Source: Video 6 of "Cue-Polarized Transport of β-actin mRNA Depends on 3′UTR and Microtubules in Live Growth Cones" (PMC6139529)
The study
The authors put fluorescently labelled β-actin mRNA into Xenopus laevis retinal ganglion cells by electroporating embryonic eyes, culture the eye tissue, and film the RNA in axons and growth cones to test how the guidance cue Netrin-1 and the cytoskeleton affect its movement.

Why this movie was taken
It belongs to the two-colour live imaging of RNA together with dynamic microtubules. The cell carries Cy3-labelled β-actin mRNA (seen as granules, taken to be magenta) and EB1-GFP (green), a protein that binds the growing plus ends of microtubules. According to the text, Netrin-1 was added to the bath in these experiments; when it was added relative to the first frame is not stated. Spinning-disc confocal, one merged panel, 139 frames. The printed clock runs from 0 to 4 min 10 s, about 1.8 s per frame. Scale bar 7 µm. The file has no descriptive caption; the colour assignment is inferred from the text and the frames.

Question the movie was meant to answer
How do β-actin mRNA granules and EB1-marked microtubule tips move in the growth cone, and is there any relation between their movements?

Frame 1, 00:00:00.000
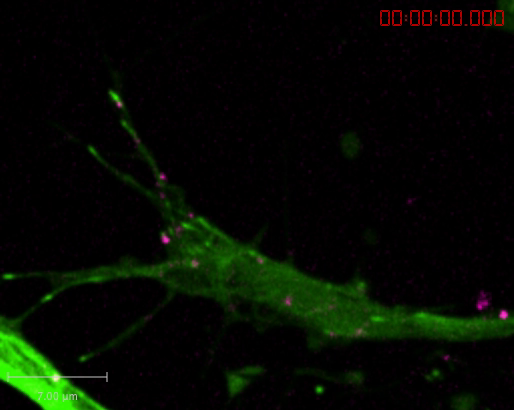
A retinal ganglion cell axon ends here in a growth cone, the motile tip that reads guidance cues. The axon shaft widens into a central region, which sends several thin processes forward. One of them reaches a neighbouring, strongly expressing EB1-GFP process. In growth cones generally, bundled microtubules fill the shaft and centre, and dynamic ones probe the actin-rich periphery. EB1 binds the GTP-like cap of a growing plus end and falls off when growth stops, so each short EB1 streak marks a polymerising tip, above a haze of unbound protein. β-actin mRNA travels in RNA-protein granules, carried by motors on microtubules or diffusing and tethered. Netrin-1 is known to stimulate local β-actin translation, so granule position could determine where new actin is made.

Microtubules are already growing along the shaft, in the front of the central region and far into the processes, where EB1 accumulates near the tips. The mRNA granules are sparse and discrete, scattered through the centre and clustered at the base of the upper processes. One sits just behind the EB1 streak near an upper tip. That closeness could be chance in so narrow a process; only shared movement would suggest coupling. Several bright RNA spots lie outside the growth cone and probably are not its cargo.

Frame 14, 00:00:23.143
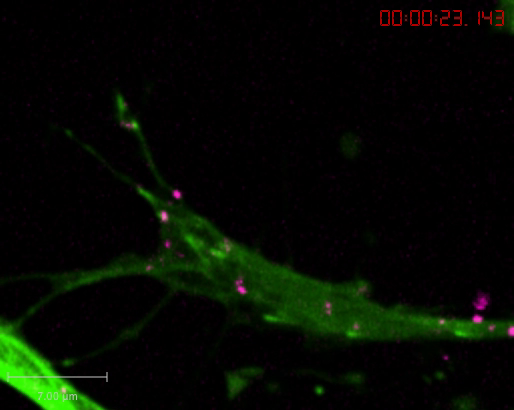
The growth cone's microtubules are growing in new places. EB1 streaks fade from the ends of the processes near the neighbour, so those plus ends probably paused or began shrinking. New streaks run along the rear of the central region and into the base of the second upper process. In the first upper process the EB1-marked microtubules curl into a hook, while faint EB1-GFP still outlines thin branches beyond it, so microtubules are bending inside a process that reaches farther out.

The granules behave individually. One at the front of the central region holds still for about 10 s. A second comes down from the base of the upper processes, briefly touches an EB1 streak, and meets it at about 16 s. One granule then travels some 1.5 µm back toward the upper processes by 20 s and stops behind an EB1 streak. Which of the two moved is unclear, but speeds of a few tenths of a µm/s suit motor transport, and the stop favours a shared track over attachment to the tip. A large granule appears at the opposite border between two frames at 3.6 s and parks there for about 12 s before moving. The granule in the curl lingers, slipping back slightly.

A correction: one bright spot beside the shaft creeps about 2 µm toward the growth cone, so it is probably axonal cargo; its diffuse neighbour stays put.

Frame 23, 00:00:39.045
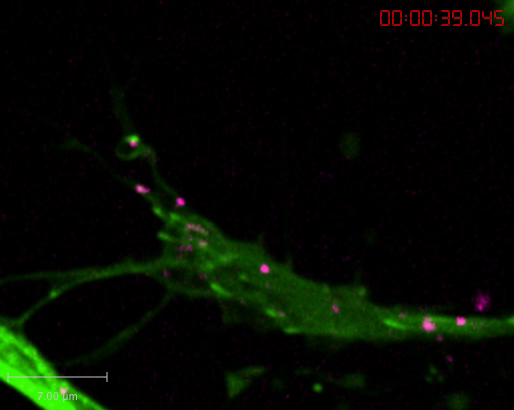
The axon delivers fresh β-actin mRNA to the growth cone. A large granule enters from the shaft, runs forward about 5 µm at roughly 1 µm/s, slows by 32 s and parks at the narrow neck. Microtubule plus ends in neurons typically grow at only 0.1-0.2 µm/s, so this cargo cannot be riding a growing tip; a kinesin-type motor on an existing microtubule is likelier. On the way it overtakes an EB1 streak and stops over it; the streak then grows on ahead and leaves it behind. The bright spot beside it creeps another micrometre forward into the shaft, strengthening its identification as axonal cargo.

At the front, EB1 streaks crowd toward the upper processes. In the second process, a granule, probably the one from its base, advances behind an EB1 streak, then stalls as the streak fades. This suggests a shared track, though coupling remains possible.

In the first process the EB1-marked microtubules buckle into a loop and their end draws back. The faint branched outline of the process stays in place beyond the loop, so the microtubules are withdrawing inside a standing process rather than the process retracting. The granule stays in the loop, so its backward shift is probably passive. Rearward pulling by actin flow could cause the buckling, but actin is not labelled.

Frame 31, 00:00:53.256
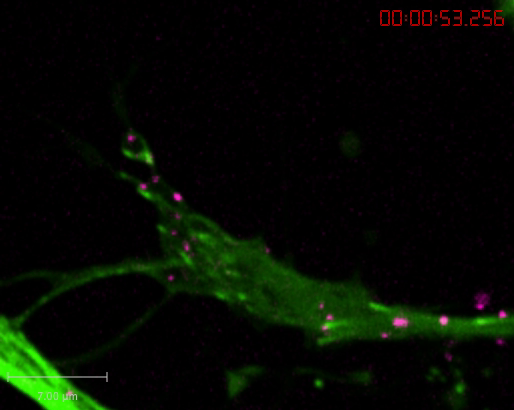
The growth cone now shows plus ends and granules parting company. In the second upper process, EB1 streaks grow up to and past a β-actin mRNA granule that barely shifts, so that granule is not carried by a growing tip and is probably tethered or paused. In the looped process the brightest EB1 signal shifts round the loop while its granule stays on the far side, which weakens the coupling left open earlier.

At the neck, the large granule pauses about 7 s, jumps roughly 1.4 µm within one frame, then pauses again, as expected of intermittent motor transport. The granule behind it creeps a micrometre forward and stops, and another enters along the shaft.

Along the edge of the central region opposite the upper processes, EB1 streaks advance at about 0.2-0.3 µm/s. Small granules gather at the rear of this region, and at least one seems to run back there at near 1 µm/s. If correctly linked, this suggests minus-end-directed transport, probably by dynein if microtubules there point forward.

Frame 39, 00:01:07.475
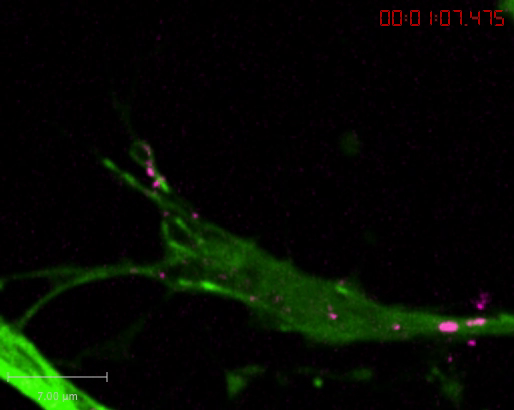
The growth cone is remodelling its front microtubules while β-actin mRNA moves both ways through its neck. In the looped process, the bright EB1 streak moves about 2 µm back toward the centre at roughly 0.15 µm/s, while the loop itself shifts much less. A plus end has probably grown round the bend and now points backward, inside a process whose faint outline still stands beyond the loop.

Granules collect at the neck of this loop. They overlap the EB1 streak briefly, then spread ahead of and behind it, arguing for a shared route rather than a lasting link. A bright granule paused nearby for several seconds vanishes between 62 and 66 s as the cluster brightens, so it may have joined.

Elsewhere plus ends advance at about 0.2 µm/s along both edges of the central region, while its rear streaks fade.

The large granule at the growth-cone neck gives way to several small spots by 58 s, through splitting, dispersal or loss of focus. At 64 s a large granule is there again, and it runs back into the shaft about 2.7 µm by 67 s, near 0.7 µm/s, meeting RNA already there. This is probably dynein-type transport, so delivery into the growth cone is not one-way.

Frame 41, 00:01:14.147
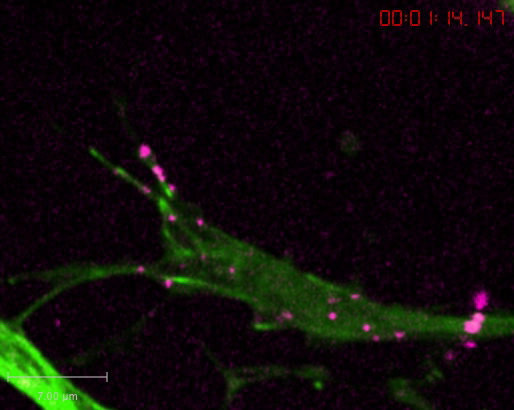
The growth cone's microtubules keep growing while β-actin mRNA granules run, stop and reverse on their own schedule. The recording breaks here for about 5 s, between 1:07 and 1:12. Afterwards the RNA-channel background is roughly six times higher and even the stationary spot beside the shaft is over twice as bright, so brighter granules need not mean more mRNA. A setting or the bath may have changed; nothing in the movie says which.

Plus ends advance at 0.2-0.3 µm/s along both edges and in the second upper process. Another EB1 streak juts from the edge opposite the upper processes, where a microtubule probably enters a small new spike. At the front of that edge, a plus end grows up to a granule that hardly moves.

In the looped process the EB1 loop has collapsed during the break and the backward-pointing EB1 streak has nearly stalled. RNA sits at the far end at 72 s, then some appears about 1.6 µm back within one frame, most simply explained by two-way motor transport.

At the rear of the central region, one granule creeps forward, then runs about 1.2 µm in 1.8 s, passing a stationary one. The large shaft granule has moved back another 2 µm and joins those behind it.

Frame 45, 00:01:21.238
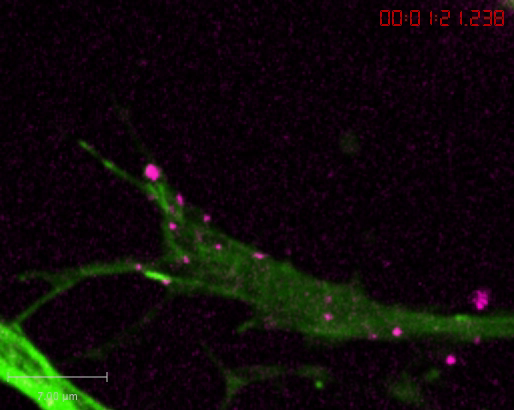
The growth cone gives its clearest case yet of a microtubule tip and a β-actin mRNA granule moving independently. At the front of the edge opposite the upper processes, an EB1 streak's leading end advances about 2 µm at 0.25-0.3 µm/s, straight past the granule it had reached. That granule barely shifts, so it is probably tethered or paused.

The axon sends cargo back: the large shaft granule reverses at roughly 0.5 µm/s and leaves the field by 81 s, preceded by a faster fragment or neighbour. This supports the suspected reversal. Axonal microtubules generally point plus-end-out, so dynein is the likely motor.

In the looped process the EB1-rich microtubules and their RNA draw in by about 1.5 µm. The granules meet, separate, briefly form a C shape, perhaps around the bend, then compact into one spot. The thin branched outline of the process stays where it was, so microtubules and cargo are being pulled or transported back through a process that has not itself retracted.

EB1 advances nearly 1 µm in the second upper process, and the small spike extends about as far; EB1 then fades in the spike, so its microtubule probably stopped growing.

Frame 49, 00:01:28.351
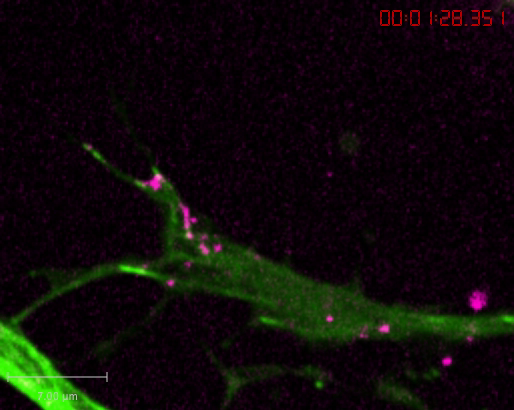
The growth cone moves β-actin mRNA both ways at once, and far faster than its microtubules grow. In the looped process, the compact RNA cluster splits by 1:25. Part of it apparently runs about 2.4 µm toward the centre in one frame, roughly 1.3 µm/s, reaching a small resting granule, which brightens. An elongated RNA streak then stretches inward from there. Meanwhile, a granule from the central region's edge seems to run forward about 4 µm in 3.6 s, then slows to a crawl near the streak's inner end. If these links are right, dynein- and kinesin-driven cargoes are meeting at this base, though mixed microtubule polarity remains possible.

The plus end at the front of the opposite edge keeps growing at about 0.25 µm/s toward the neighbour. It passes a second granule, which drifts slightly backward, while the first stays behind. This strengthens the case that these granules do not ride growing tips.

EB1 reappears at the base of the small spike, so a new plus end is probably probing there.

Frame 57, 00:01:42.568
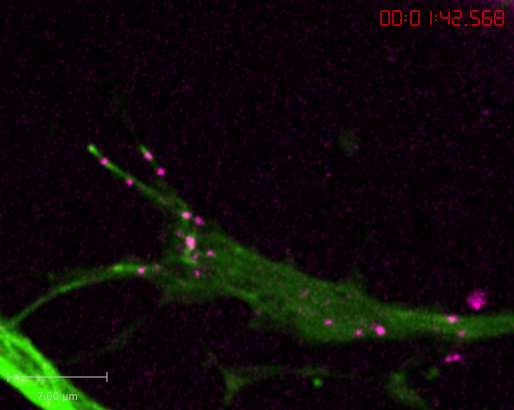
The growth cone disperses the β-actin mRNA clustered at the loop, sending granules outward along both upper processes. In the loop-side process, an EB1-marked plus end grows about 1.7 µm. A granule pauses behind it, then covers a similar distance within 3.5 s, catches the streak and stops; a second follows the same route. Two granules also settle in the longer process, one after an outward run of about 2 µm. Their common base draws back another 1.5 µm, leaving a compact RNA cluster there.

On the process to the neighbour, the EB1 streak slows and fades. A granule it had passed probably runs about 2.4 µm in 3.6 s to just behind it, then slips back slightly. That granule was therefore paused rather than lastingly tethered. Catching a slower tip suggests motors walking to the end of a shared microtubule, not carriage by EB1.

Another granule runs back along the central region into the shaft, about 8 µm near 1 µm/s, as dynein could drive. EB1 vanishes from the small spike, so its microtubule has stopped growing.

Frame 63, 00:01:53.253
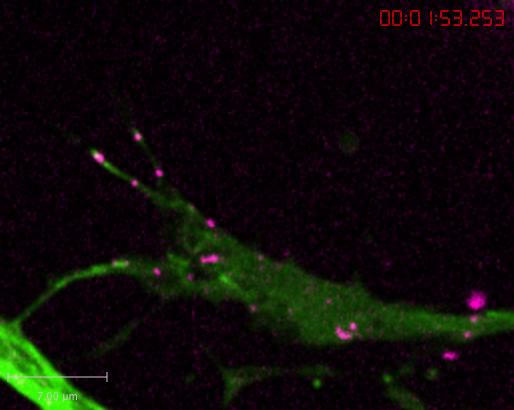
The growth cone now gives its best candidate for joint movement. In the shorter upper process, the β-actin mRNA granule that had caught the EB1 streak advances about 1.5 µm with it, averaging 0.14 µm/s, a typical plus-end speed. It moves in steps with pauses, however, and the EB1 is faint, so short motor runs limited by the track's growing end could explain this as well as binding to the tip. In the longer process the plus end stalls and slips back slightly, and a granule jumps most of a micrometre to close onto it.

Elsewhere they stay independent. An EB1 streak advances about 2 µm along the opposite edge at 0.25-0.3 µm/s, leaving a nearby granule behind. On the process to the neighbour, the granule slips back about 1 µm from the EB1.

At the retracting base, the RNA cluster loosens and retreats, with one probable jump of 1.7 µm in a frame, beside a persistently hooked EB1 structure, probably bent microtubules. At the rear, a long-paused large granule runs forward about 2.4 µm in 3.6 s and joins others.

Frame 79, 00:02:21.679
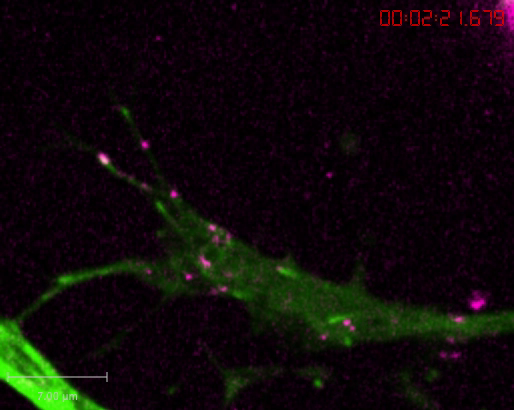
The growth cone breaks up the earlier best candidate for joint movement. In the shorter upper process, the EB1-marked plus end grows about another micrometre from 2:02, while its β-actin mRNA granule stops and slips back slightly, opening a gap of almost 3 µm. The earlier joint advance therefore was not a lasting attachment. In the longer process, EB1 and RNA stay overlapped but retreat about 0.8 µm and then hardly move; persistent EB1 suggests polymerisation offset by rearward pull on the microtubule.

Two other granules, at the shorter process's base and on the neighbour-bound process, drift back about 2 µm fairly steadily at 0.07-0.08 µm/s. That suits actin retrograde flow or retraction better than stepping dynein. Meanwhile EB1 appears farther out toward the neighbour. A trailing granule in the longer process probably runs back into the centre at nearly 1 µm/s by 2:02, resembling motor transport.

The hooked EB1 structure gives way to a straight streak aimed into the upper processes, and new plus ends grow behind it in the central region.

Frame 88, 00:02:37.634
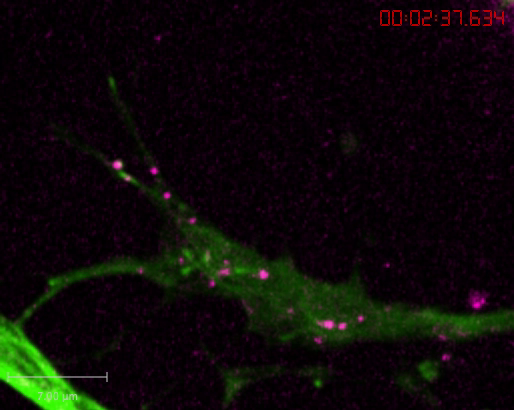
The growth cone pulls β-actin mRNA backward while microtubules grow forward beside it. In the shorter upper process, EB1 advances about 2.2 µm at 0.14 µm/s, while the granule drifts back about 1.9 µm fairly steadily at 0.12 µm/s. Their gap widens to about 7 µm, so the granule is clearly not carried by that tip. Coupling to retrograde actin flow is a likely explanation, although slow motor transport remains possible.

In the longer process, the front granule slips back about 1 µm. The EB1 streak previously at the base grows about 3.4 µm, reaches the trailing granule by 2:35 and starts past it. They meet because the plus end grows into a nearly parked granule.

In the central region, a large granule appears beside an EB1 streak at 2:25, then creeps at about 0.07 µm/s. The plus end outruns it by about 2 µm. Near the base of the neighbour-bound process, one streak gives way to several crossing ones, probably plus ends exploring different directions.

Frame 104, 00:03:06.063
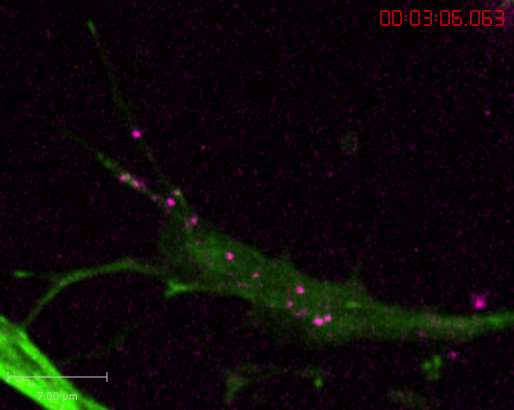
The growth cone's microtubules regrow far out along the formerly shorter upper process while its drifting β-actin mRNA regains forward motion. EB1 advances about 4 µm at 0.15 µm/s, following a thin, faintly visible outline that was there before it, so the plus end is refilling a standing process rather than extending a new one. Behind it, the granule slips back another micrometre by 3:01 and stretches outward at 3:02; in the next frame a granule lies about 3.9 µm farther out. If it is the same one, it ran at about 2 µm/s, fast for β-actin mRNA (in mouse axons, directed runs average 0.2-0.6 µm/s; PMC9804286). That points to a motor, probably kinesin on a plus-end-out track, so backward drift had not left the granule permanently tethered.

In the other upper process, the plus end grows past the granules at about 0.2 µm/s while the front one drifts back, confirming that they separate. From about 2:52 growth stalls, and EB1 then slips back and fades. At 3:01 the front granule is replaced by several spots spread along the process, suggesting that clustered RNA came apart.

Along the edge opposite, plus ends grow forward at about 0.23 µm/s, converge and splay against the cell border, perhaps held up there. EB1 also advances about 2.4 µm in a side branch of the neighbour-bound process. Centrally, the large granule holds still until 2:55, stretches rearward at 2:57 and is gone by 2:59; it may have run, split or left focus.

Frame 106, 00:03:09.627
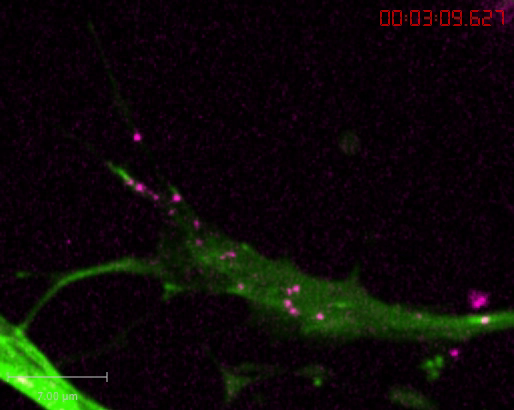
The growth cone's outermost EB1 signals dim together while the axon brings in more β-actin mRNA. Between 3:06 and 3:10 EB1 falls by about 60% at the long upper process's tip and, from 3:08, by about 40% in the neighbour-bound side branch and at the border where plus ends had splayed. Over the same frames EB1 roughly doubles in the shaft and brightens in the adjacent process, so a slight focus shift probably causes much of this. The long tip and the side-branch tip have barely advanced since 3:04, however, so a real pause in growth is possible too. The granule that leapt outward now stays parked, so its burst was brief.

In the other upper process, the EB1 streak slides back about 0.8 µm and its granules 0.4-0.5 µm in the same direction. The faint outline ahead of them stays, so microtubules and RNA are probably being drawn back together inside the process.

In the shaft, a bright granule appears and nearly stops, then overlaps the rear of a newly bright EB1 streak. A smaller one runs ahead at about 0.5 µm/s, consistent with motor transport. At the central region's rear, a plus end grows forward at 0.26 µm/s.

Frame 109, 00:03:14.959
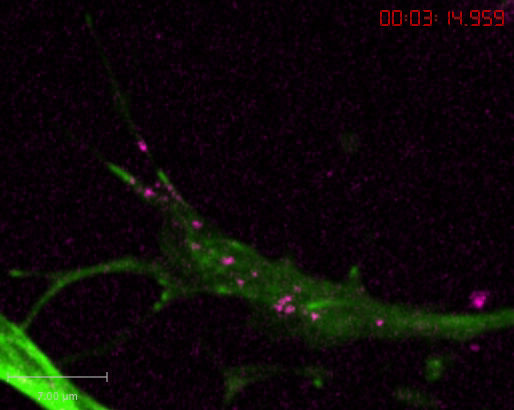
The growth cone's outer EB1 signals come partly back while β-actin mRNA keeps to its own timing. In the neighbour-bound side branch EB1 returns to its former brightness within a frame or two and advances about 0.5 µm, so the dip there was no lasting stop. At the long upper process's tip EB1 creeps on about 0.5 µm but stays dim. At the splayed border EB1 extends about 1 µm along a thin spike, so the border is not a firm barrier.

In the long upper process, another plus end grows about 1.4 µm at 0.26 µm/s, leaving a bright granule behind. At 3:15 faint spots strung along that process replace it, suggesting splitting or rapid movement. The outer granule abruptly slips back 1 µm. At the central region's rear, another plus end overtakes a creeping granule.

In the adjacent process, EB1 holds position while the main granule drifts back at about 0.12 µm/s, so retraction of the whole process cannot explain that drift; retrograde actin flow might. In the shaft, the smaller granule probably runs forward 3 µm by 3:13, whereas the bright one slips back and then disappears, its destination unclear.

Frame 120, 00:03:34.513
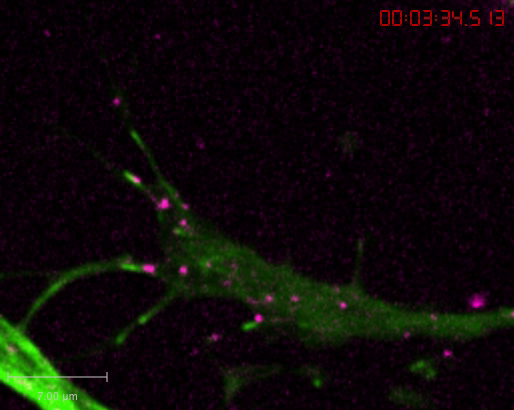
The growth cone gives two new candidates for joint movement, alongside clear separation elsewhere. Along the edge opposite the upper processes, a plus end grows about 5 µm in 16 s, near 0.3 µm/s, and turns into the base of the neighbour-bound process. A β-actin mRNA granule appears at its front by 3:26 and stays within a micrometre for roughly 2 µm. A fast motor run probably brought it there; afterwards tip binding and transport along the same track both remain possible. At the rear border, another granule keeps beside EB1 for about 1.5 µm at 0.15-0.2 µm/s.

In the long upper process, by contrast, the outer granule's RNA stretches back toward the base at 3:17. By 3:19 one granule rests near the base and another lies farther out, which gains a net 3 µm by 3:22 in two jumps separated by a pause, then nearly stops. Which granule went where is uncertain. The plus end grows behind it at 0.18 µm/s and remains about 2 µm short, so that tip cannot be pulling it; an older microtubule probably serves as track.

In the adjacent process, EB1 slips back about a micrometre while RNA creeps outward to meet it. The rear cluster disperses, and a shaft granule advances 2.5 µm in 3.6 s. EB1 also extends steadily along the lower spike.

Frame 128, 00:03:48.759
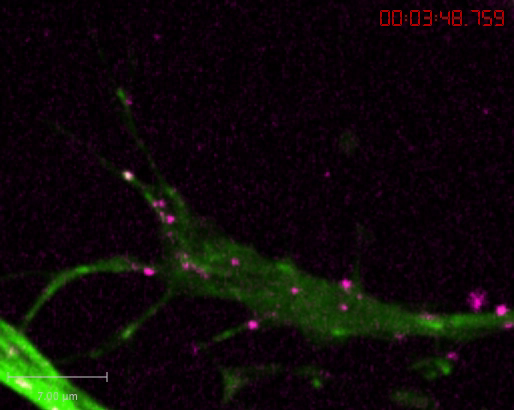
The growth cone undoes both recent candidates for joint movement. In the neighbour-bound process, the β-actin mRNA granule jumps about 1.6 µm onto the EB1 streak in one frame, then slips back to roughly its starting point by 3:43, while EB1 advances about 3 µm at 0.23 µm/s. At the rear border, EB1 extends about 2 µm into a thin process, but its granule creeps only about 0.6 µm. Both contacts were brief, favouring shared tracks over lasting tip attachment.

In the long upper process, a plus end grows about 3 µm, reaches the nearly parked outer granule by 3:47 and starts past it. Next door, the front granule edges outward as EB1 compacts onto it. Another plus end threads the cluster at their base, which breaks into several spots.

The shaft receives a large granule at 3:40, which parks. There, a single EB1 comet grows about 3 µm toward the cell body at 0.25 µm/s, its bright head leading and its tail trailing toward the growth cone. Its plus end therefore points backward. Such comets are rare in regenerating retinal neurites, where 98% run forward (PMC12876149), but one backward microtubule means transport direction alone cannot fully distinguish dynein from kinesin.

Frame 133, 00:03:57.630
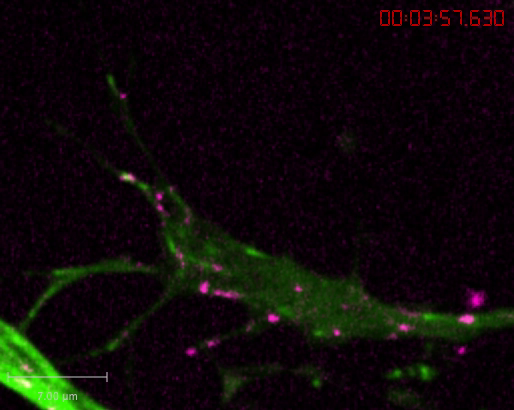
The growth cone moves a β-actin mRNA granule and a microtubule plus end in opposite directions within one process. In the neighbour-bound process, EB1 grows about 1.8 µm outward at 0.2 µm/s while the granule it outran runs back about 4 µm into the central region. The granule speeds up from roughly 0.25 to 0.9 µm/s, so its last stretch looks motor-driven, probably by dynein, rather than by retrograde flow alone.

In the lower front process, RNA overlaps an EB1 streak and moves out with it at about 0.2 µm/s until 3:52, a true if short joint movement. Then the RNA stops and slips back about 0.4 µm while EB1 grows on by 0.8 µm.

On the rear border, a granule lands on an EB1 streak at 3:50 and stays put while the streak grows on by more than a micrometre. In the nearby thin process, EB1 fades and a faint RNA spot already near the tip brightens; the granule from the base probably ran out to it, and another now sits at the base.

At the opposite rear edge, a long-parked large granule stretches and leaves. It may become the RNA streak now near the front, at nearly 2 µm/s. In the shaft, a parked granule restarts at about 0.7 µm/s. EB1 at the base of the upper processes shifts about 1 µm rearward, perhaps another backward-pointing microtubule.

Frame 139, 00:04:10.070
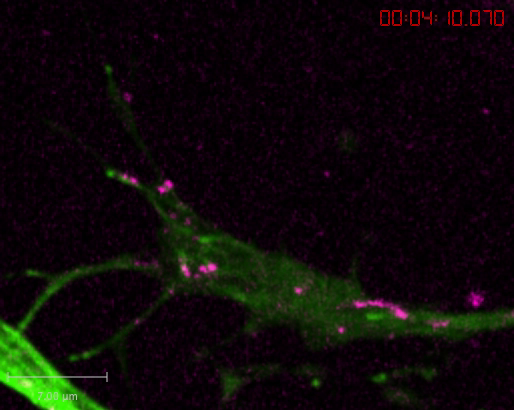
The growth cone ends the movie as it began, with plus ends growing steadily while β-actin mRNA granules run, pause and reverse. EB1 advances at about 0.3 µm/s along the upper central edge and near 0.2 µm/s in the lower front process, with no granule at the tips. There, the RNA that had briefly travelled with EB1 drifts back another 1.2 µm at 0.1 µm/s, so the two have fully parted. The backward-pointing EB1 streak at the upper processes' base moves about 2 µm, then stalls by 4:05, supporting reversed microtubule growth.

The granule from the neighbour-bound process probably continues rearward along the edge, about 3 µm at 0.4 µm/s, while a large one probably runs about 6 µm out the thin process by 4:05, near 0.9 µm/s, to the RNA at its tip. That process is empty at 4:10, but the last frame follows a 3.6 s gap, long enough for return or focus loss.

In the shaft, the restarted granule catches an EB1 streak at 4:03 and keeps beside it briefly. At 4:10 a curved RNA streak extends past it, from several granules or rapid motion.

Overall, contacts are brief, favouring motor transport along shared microtubules, with tethering and retrograde drift, over lasting attachment to growing tips. Without a known Netrin-1 time, its effect cannot be judged here.

